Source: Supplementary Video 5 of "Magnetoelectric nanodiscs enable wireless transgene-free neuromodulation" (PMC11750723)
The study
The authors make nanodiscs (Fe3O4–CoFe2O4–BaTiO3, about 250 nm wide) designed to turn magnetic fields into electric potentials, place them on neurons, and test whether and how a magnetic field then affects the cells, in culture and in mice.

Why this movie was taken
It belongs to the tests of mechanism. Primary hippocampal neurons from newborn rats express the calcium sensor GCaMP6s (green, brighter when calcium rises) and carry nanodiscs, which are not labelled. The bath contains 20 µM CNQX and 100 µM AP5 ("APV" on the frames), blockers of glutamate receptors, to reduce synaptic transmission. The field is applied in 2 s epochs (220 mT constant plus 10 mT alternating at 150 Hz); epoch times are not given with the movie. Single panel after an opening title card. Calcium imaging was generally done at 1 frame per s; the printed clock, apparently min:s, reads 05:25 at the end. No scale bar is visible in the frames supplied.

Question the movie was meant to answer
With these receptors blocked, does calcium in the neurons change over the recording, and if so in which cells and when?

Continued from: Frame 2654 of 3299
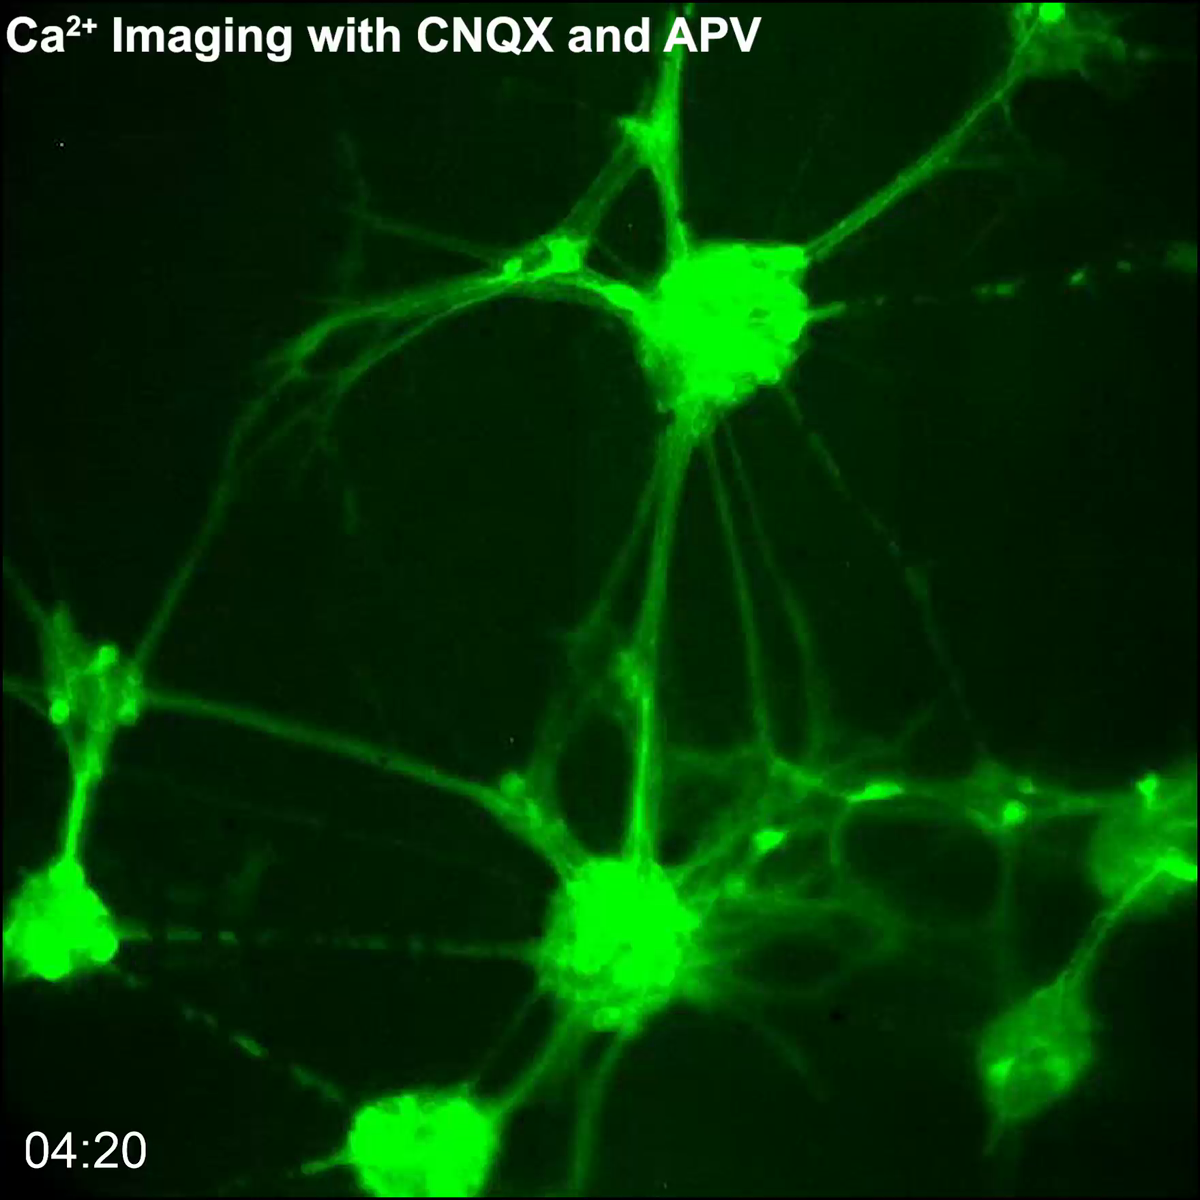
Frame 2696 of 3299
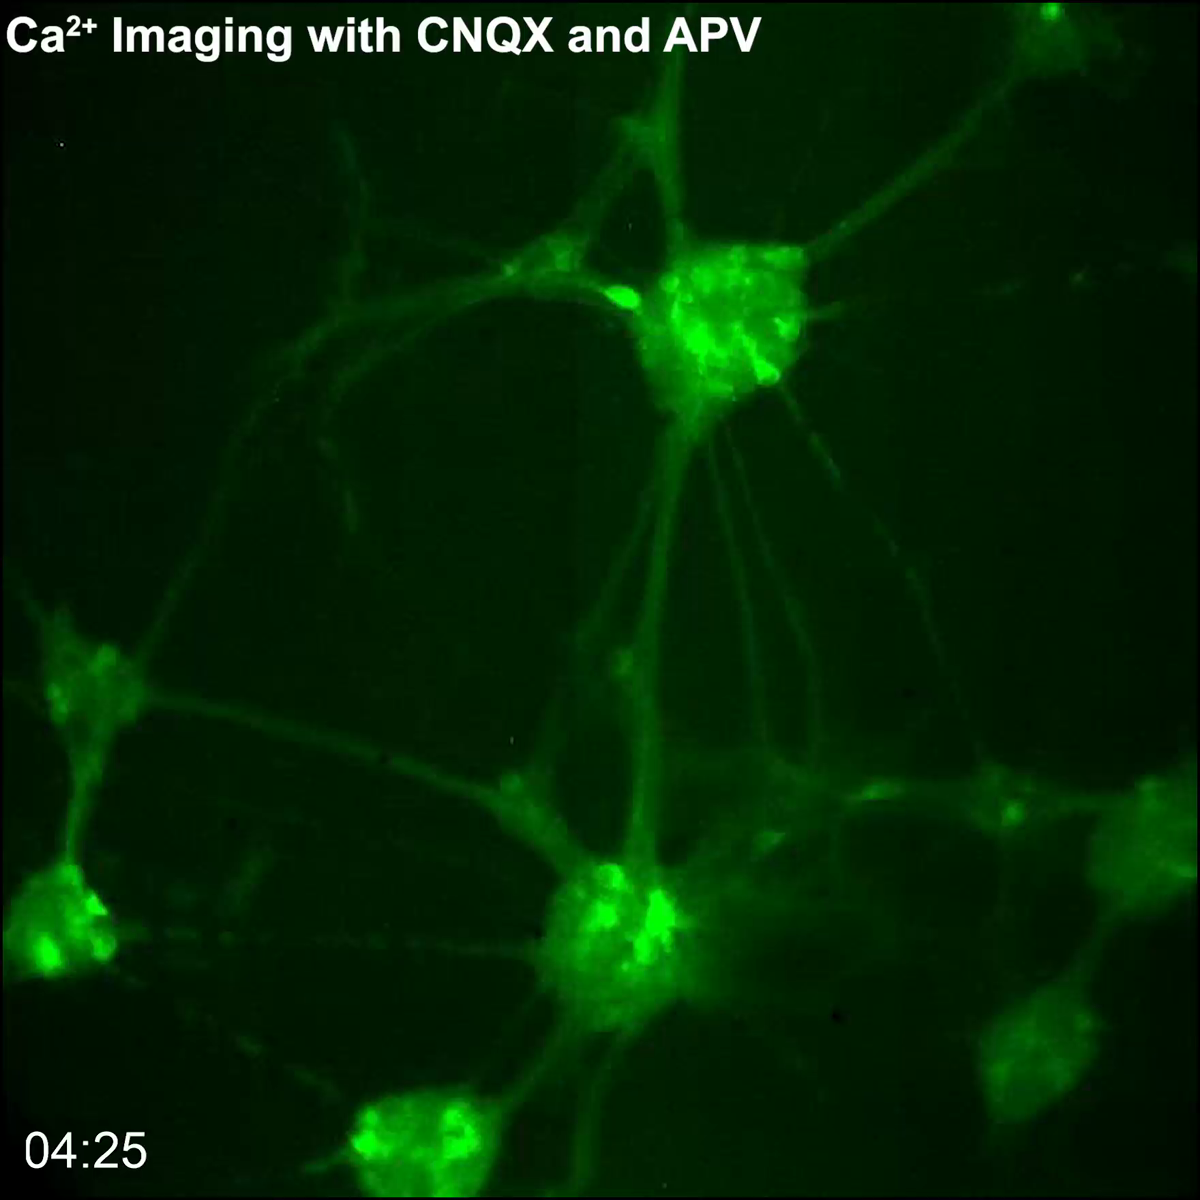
The neurons stop this follow-up burst and clear most of its calcium within about 4 s, without firing as a group again. GCaMP6s is down from its peak in the last sample of 04:20, drops sharply by 04:22 in neurites, bundles and the right-hand clumps, and falls more slowly to 04:25.

Individual somata again outlast their surroundings. Groups of cells in the central and left-hand clumps stay bright, as does the cell beside the upper clump that recovered slowly after the first large discharge. The small cells along the right-hand bundle fade steadily. That the same cell is slow after each large load points to a stable property, such as its calcium buffering, clearance or firing habit, more than to chance.

The burst ended sooner than the large discharges, perhaps because potassium currents or transmitter depletion had not fully recovered. No field label appears.

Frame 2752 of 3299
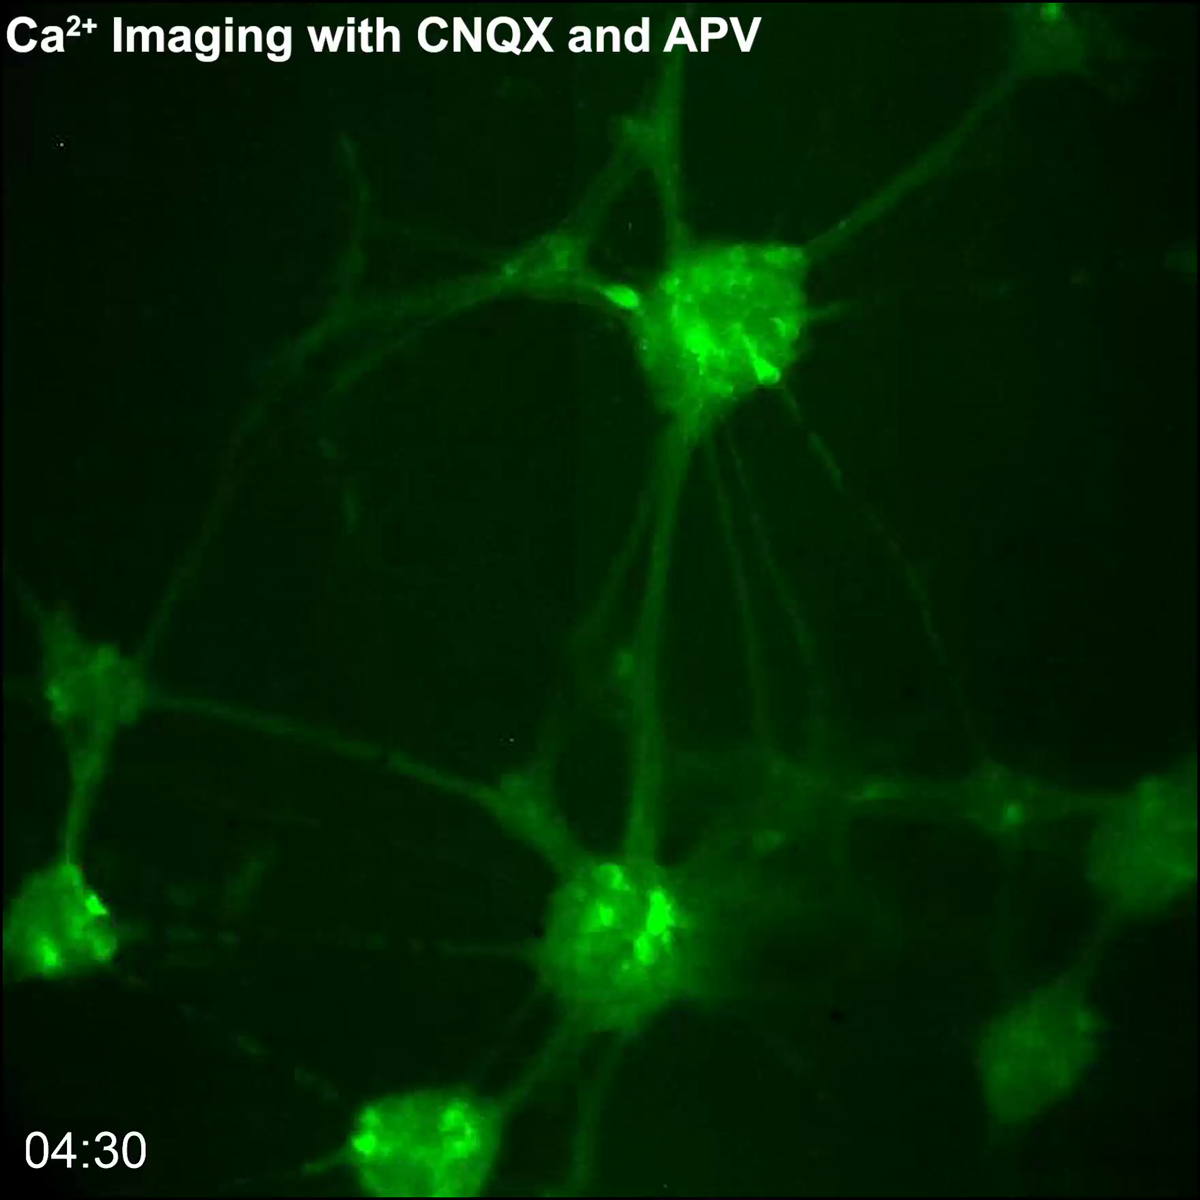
The neurons stay quiet as a group from 04:25 to 04:30 and slowly remove the calcium left by the follow-up burst. GCaMP6s fades gradually in the small cells along the right-hand bundle, in the cell beside the upper clump and in some somata of the left-hand and central clumps, while the main bundles and right-hand clumps change little. With samples a second or so apart, another large burst is unlikely to have been missed, and no field label appears.

This tail is slower than the sensor's own decay, so it probably reflects real residual calcium being pumped out or released by mitochondria, or sparse firing in those cells.

The quiet has now outlasted the roughly 5 s pause before the follow-up burst, so that rebound has not repeated at the same interval. Potassium currents or depleted transmitter may be holding the network below threshold, though the cells are not yet back at a clean baseline.

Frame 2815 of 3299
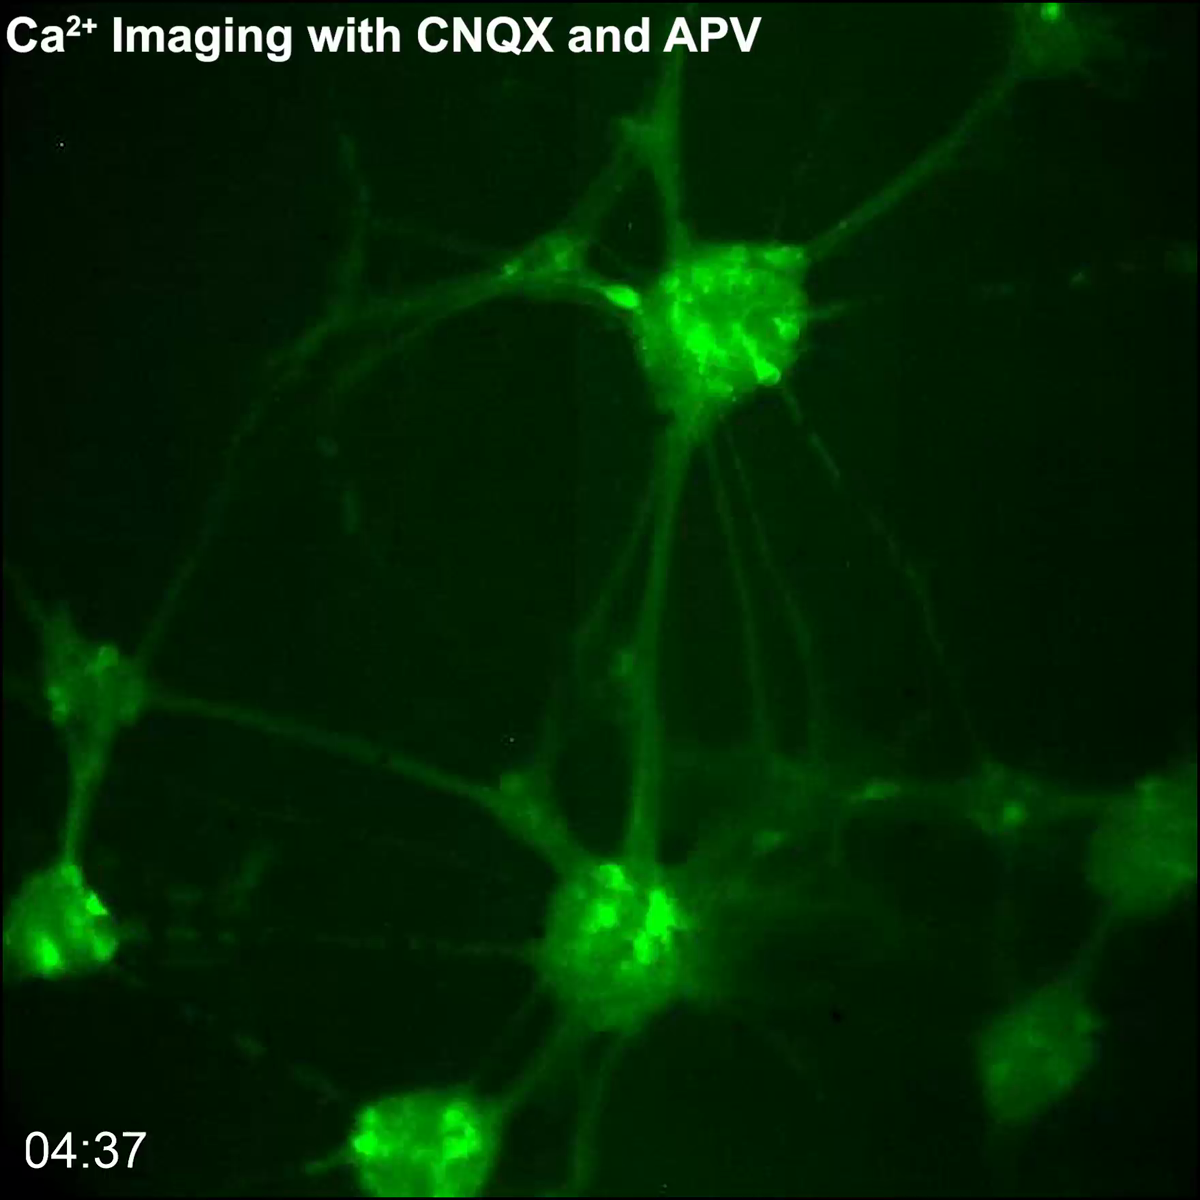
The neurons fire another brief group burst at 04:32, about 13 s after the last, again with no field label. GCaMP6s reaches its lowest point at 04:30 and lifts by a few per cent in all clumps at 04:31, then surges at 04:32 in every clump, the bundles and the beaded processes. A faint foot one sample before the surge also opened the two large discharges, which suggests that a little firing spreads first and the full burst follows within a second. The right-hand clumps rise in the same sample and more than double their resting signal, with one cell body standing out in the lower one. Most signal in the neurites is gone by 04:35, while some somata, mainly in the upper and central clumps, are still dimming at 04:37.

Bursts near 04:10, 04:19 and 04:32 suggest the network has become more excitable, each one probably ending by potassium currents or transmitter depletion that then recover. Residual or GABA-mediated coupling could synchronize it.

This burst resembles the 03:28 field response in speed, size and near-simultaneous onset, so those features do not identify a field-driven event; only its timing with the label does.

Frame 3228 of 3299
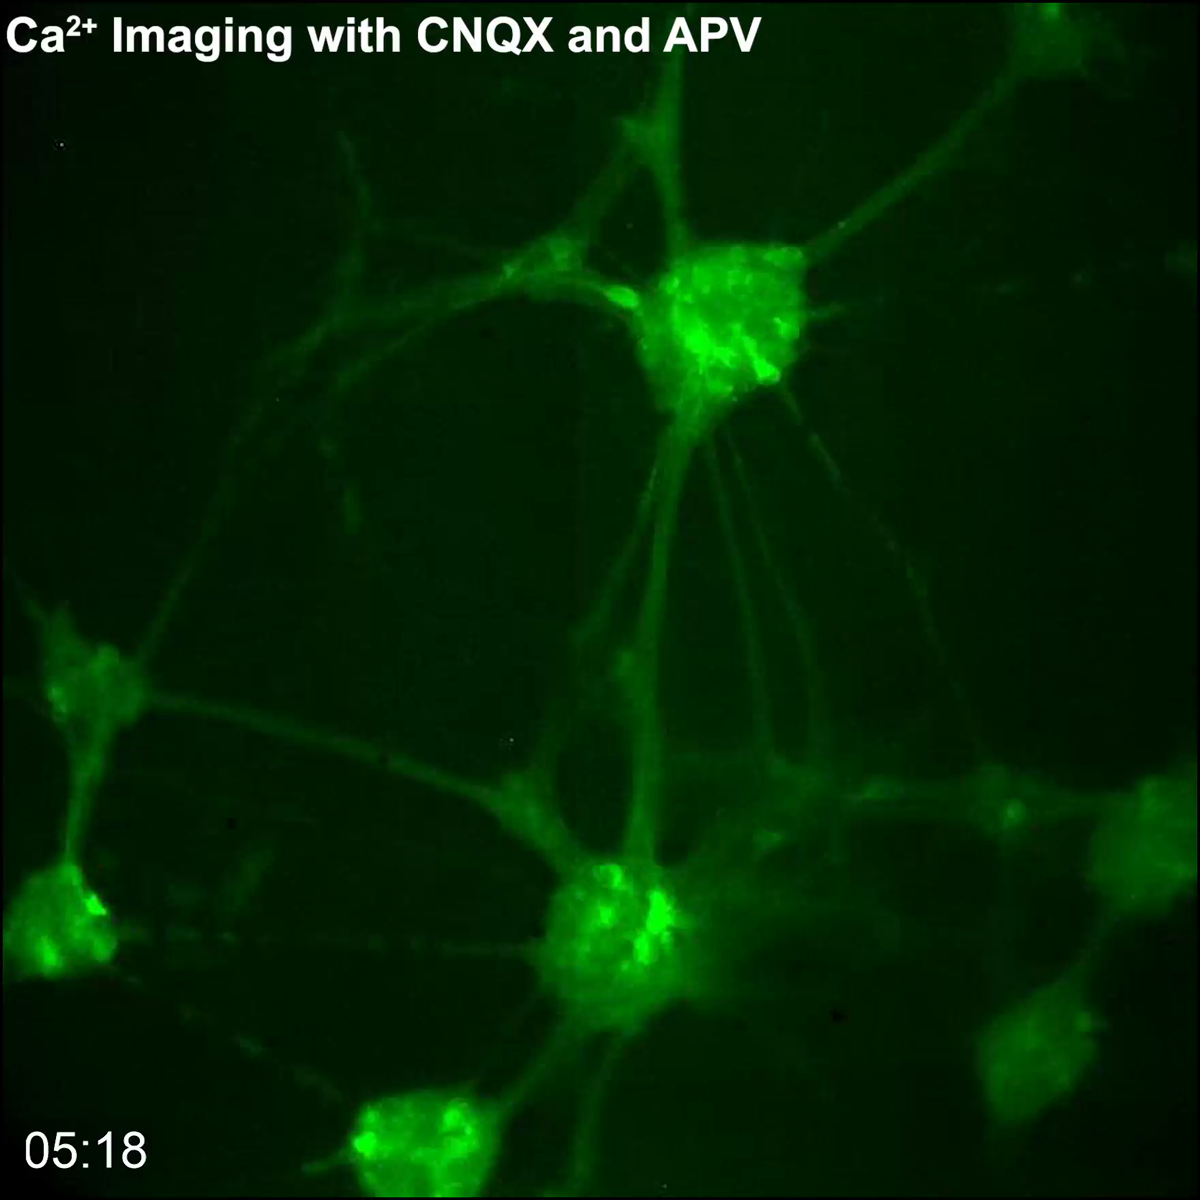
The neurons slowly clear the calcium left by the 04:32 burst and stay quiet as a group to 05:18. GCaMP6s fades gradually in the small cells along the right-hand bundle, in the cell beside the upper clump and in several somata of the left-hand clumps, reaching its lowest level near 04:45. The clumps then climb again by a few per cent, as after the first large discharge, so the slow reset and recovery of resting signal repeats.

The greater excitability suggested by bursts about 9 and 13 s apart now looks like a passing episode. The three marked epochs came 90 s apart; at 04:58, where a fourth would have fallen, no label appears and no calcium rise occurs.

At about 05:15 one cell body inside the upper clump starts to brighten, gaining roughly 15% by 05:17. A short stretch of process in the bundle leaving the clump also brightens, by several counts over the same few seconds, while the central clump stays level. This is probably one neuron, or a few, firing without recruiting the network, as the blockers should favour. A focus shift would not be confined to one cell and its process.

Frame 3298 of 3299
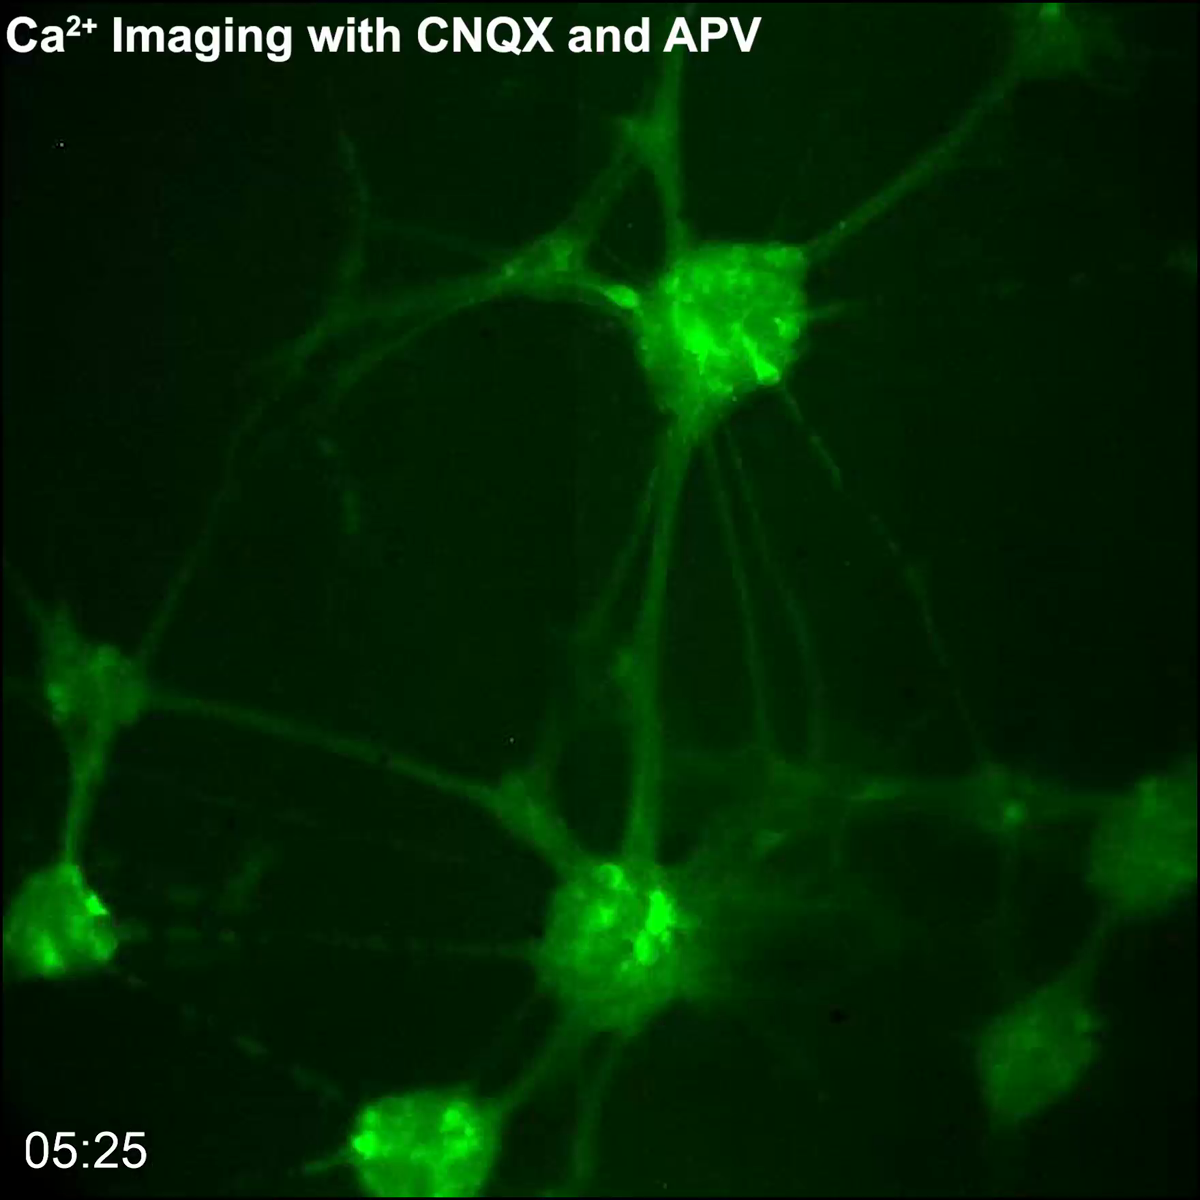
The neurons stay quiet as a group to the end of the recording, with no field label between 05:18 and 05:25. The single cell active inside the upper clump stays bright until about 05:19 and then loses nearly all its extra signal over some 5 s, while every other clump holds steady. A rise and fall of this shape, about 8 s in all and limited to one cell and part of the bundle, fits a brief run of firing whose calcium is then pumped out. It did not grow into a group discharge.

Calcium did change with AMPA and NMDA receptors blocked, in every clump. Group rises began with two of the three marked epochs, weakly at 00:28 and strongly at 03:28, but none followed the epoch at 01:58. Larger or similar group discharges also came with no field label. The network was thus neither silenced nor fully uncoupled, and the field, if it acts, does so only when the cells are ready to fire. Three epochs, without a disc-free or field-free control here, cannot separate direct nanodisc drive from residual coupling, mechanical effects or coincidence.

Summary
These hippocampal neurons form clumps joined by neurite bundles. Depolarization probably triggers spiking and calcium entry through voltage-gated channels, which GCaMP6s reports; pumps and exchangers then restore calcium. CNQX and AP5 should block most fast glutamate excitation, yet groups of cells still fired together.

The recording opens on falling calcium, probably the tail of an earlier discharge. The field is labelled ON three times, 90 s apart. At 00:28 calcium rose in every clump, by about 16–67%, followed by unlabelled rises at 00:34 and, in the left-hand and some bottom cells, 00:37. At 01:58 nothing changed. A massive unlabelled discharge ran from 02:35 for several seconds. At 03:28 the field was followed within a second by a strong, brief rise. A second large unlabelled discharge began at 04:08–04:10, with further bursts at 04:19 and 04:32. No group burst followed through 05:25.

Somata usually cleared calcium more slowly than neurites, and the discharges were reversible. Potassium currents, channel inactivation or transmitter depletion probably ended them.

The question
Yes: calcium changes with the receptors blocked, in all clumps. The dim right-hand clumps take part too; relative to their own resting level they more than double at 03:29 and 04:32, and in both large discharges they rise within about a second of the others. Rises begin with two of three field epochs, at 00:28 (frames to 358) and 03:28–03:29 (frames to 2185), but not at 01:58 (frames 1231–1243). Unlabelled group rises occur at 00:34 (393), 00:37 (about 421), 02:35–02:36 (1653), 04:10 (2584), 04:19 (2654) and 04:32 (2815).

If bursts fell at random at the rate seen outside the epochs, one would start within 2 s of a given field onset about 4% of the time, so two of three is unlikely by chance; but bursts cluster, which weakens this estimate. The movie shows when and where calcium changes, not the cause: there is no disc-free, field-free or pre-drug recording of this culture.

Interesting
First, synchronous discharges survive CNQX and AP5. In spinal cord cultures CNQX alone abolished network bursts (PMC7198714), so another coupling probably acts here. GABA depolarizes young cultured hippocampal neurons (PMC3158756), and gap junctions or incomplete block are possible. I am confident of the synchrony, unsure of the cause. Adding bicuculline, a gap-junction blocker or tetrodotoxin would separate these. The authors' companion movies, in other cultures, point both ways: without blockers, bursts came both with and between epochs; with tetrodotoxin, calcium still rose with the epochs, hugely and for tens of seconds after the third, so sodium spikes are not essential to every response.

Second, the same field failed at 01:58 and succeeded 90 s later. The failure is clear; the reason is a guess. Excitability may set the outcome, and both large discharges began 36–40 s after an epoch, though none followed the first one at that delay. Many epochs at varied intervals, with sham epochs, would test this.

Third, resting signal climbed slowly between discharges, by 7–10% in most clumps from 00:45 to 02:34, and was reset by each large one. This could be rising resting calcium or background firing that brings the network to threshold, or recovery from an after-hyperpolarization. I am fairly sure of the climb, unsure of its meaning. Small local events, in one pathway at 01:47 and one cell at 05:15, show that firing can also stay local. Voltage imaging or patch recording would tell whether cells depolarize during the climb.

